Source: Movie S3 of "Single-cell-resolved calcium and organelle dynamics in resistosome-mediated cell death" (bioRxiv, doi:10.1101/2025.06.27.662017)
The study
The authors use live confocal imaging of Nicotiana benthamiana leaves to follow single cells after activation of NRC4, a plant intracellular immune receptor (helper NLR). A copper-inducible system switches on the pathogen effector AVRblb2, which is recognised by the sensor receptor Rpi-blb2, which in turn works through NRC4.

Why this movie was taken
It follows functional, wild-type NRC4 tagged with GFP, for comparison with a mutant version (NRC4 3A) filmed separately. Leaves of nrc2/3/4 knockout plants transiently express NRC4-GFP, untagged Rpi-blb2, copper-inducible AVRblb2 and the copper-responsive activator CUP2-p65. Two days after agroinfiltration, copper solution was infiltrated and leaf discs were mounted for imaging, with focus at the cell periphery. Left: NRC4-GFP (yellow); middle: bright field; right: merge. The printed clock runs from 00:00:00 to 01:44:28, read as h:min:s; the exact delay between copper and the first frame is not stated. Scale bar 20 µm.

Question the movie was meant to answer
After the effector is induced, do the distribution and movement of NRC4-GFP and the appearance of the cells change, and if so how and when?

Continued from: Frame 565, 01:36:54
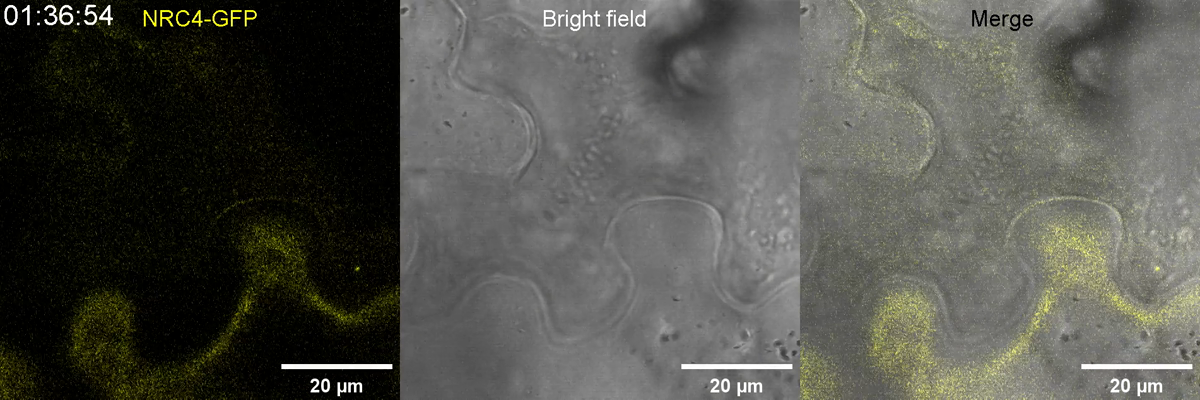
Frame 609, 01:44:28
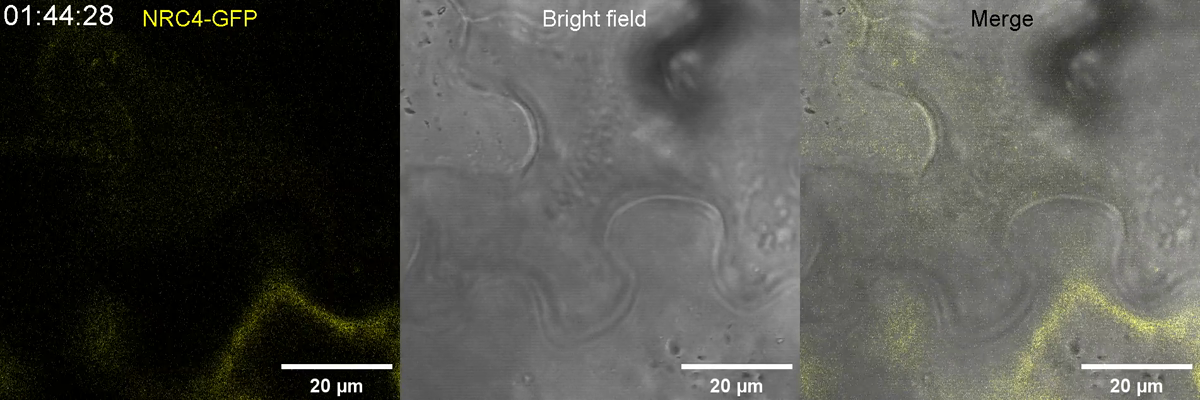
The lower cell's diffuse NRC4 is withdrawing from its lobes, probably because the cell's domed surface is leaving the optical section rather than because its protoplast is retracting. NRC4 still fills the central lobe until about 40.5 min past the hour, then thins from the tip. By 44:28 it forms a band around a darker, probably vacuolar, interior, while the left lobe has nearly emptied. The gap I called stable at 36:54 has therefore widened several-fold. But the wall outlines below blur together with this change, as a focus shift or cell sinking would produce, and the same NRC4 ring was seen when the upper cell left focus at 70 and 74.5 min. Turgor loss could cause sinking, yet granules still move and NRC4 forms no filaments, so this cell shows no clear activation.

The upper cell remains collapsed and motionless: its organelle column keeps its arrangement to the end, blurring after about 43 min, and does not return toward the wall. Two isolated NRC4 spots beside the lobe also vanish by the end. The movie thus follows one cell from NRC4 assembly through organelle arrest to protoplast shrinkage within intact walls, beside a neighbour that does not visibly respond.

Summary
NRC4 is a helper immune receptor: copper should induce AVRblb2, Rpi-blb2 senses it, and NRC4 is then activated. From other work, activated NRC helpers oligomerise and gather in membrane-associated puncta (shown for NRC2, PMC9975940), thought to let in calcium and trigger cell death.

For about 40 minutes NRC4 stayed a diffuse, shifting haze in moving cortical cytoplasm. Between 40.5 and 42 min, NRC4 in the upper cell reorganised into puncta and filaments, while refractile organelles gathered there. The filaments kept their places to within about 0.7 µm for some 25 minutes, and some were recognisable at 71 min. The organelles kept moving until 64 min, then froze between 64.5 and 67 min. From about 75 min the protoplast pulled off a wall that stayed put, opening an NRC4-free gap of 6 µm at 80 min and 12 µm by 86 min, after which it lay still. Its NRC4 faded by about 94 min. The lower cell kept diffuse NRC4 and moving granules.

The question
Yes, in one cell. NRC4 went from mobile haze (00:00:00, 00:35:03) to fixed filaments and puncta (plain at 41:55, strongest at 59–62 min); a brighter view at 35:23 showed only a mesh, so focus is an unlikely cause. The cell's appearance changed later and in order: organelle arrest about 23–26 min after the first filaments, then protoplast shrinkage from about 75 to 86 min (01:23:10). Brief losses of NRC4 at 70:06 and 74:34 were focal; its final fading is partly focal. The neighbour's withdrawal from its lobes (01:44:28) is probably focal. Shrinkage with arrest strongly suggests hypersensitive death, but no dye reports it. The unknown copper delay and the lack of an effector-free control prevent firm attribution to activation. In the separate NRC4 3A film (Movie S1) puncta accumulate slowly, without obvious filaments or loss of the cell's NRC4 outline.

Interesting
1. NRC4 formed filaments as well as puncta, and both stayed fixed while organelles moved past. Another wild-type cell (Movie S4) also formed both, but overexpression could contribute. I am confident they exist, but not what they follow. Test: co-image actin, microtubule, ER and plasma-membrane markers, apply depolymerising drugs, and compare effector-free cells.

2. More than 20 minutes separated assembly from organelle arrest, and about 10 more separated arrest from shrinkage. Assembly alone may not stop transport; calcium entry or energy loss may need to build up, and the moving granules might already have been jostling freely. I am confident of the order in this cell, not its cause. Test: image calcium, actin and a mitochondrial marker at sub-second intervals, with a death dye and z-stacks.

3. Neighbouring cells differed: the lower one kept diffuse NRC4 and moving granules for an hour after the upper one assembled it. Uneven delivery of transgenes or different thresholds could explain this. I am fairly confident of the difference. Test: tag AVRblb2 and Rpi-blb2 with other fluorophores, or use stable lines, and correlate dose with onset.

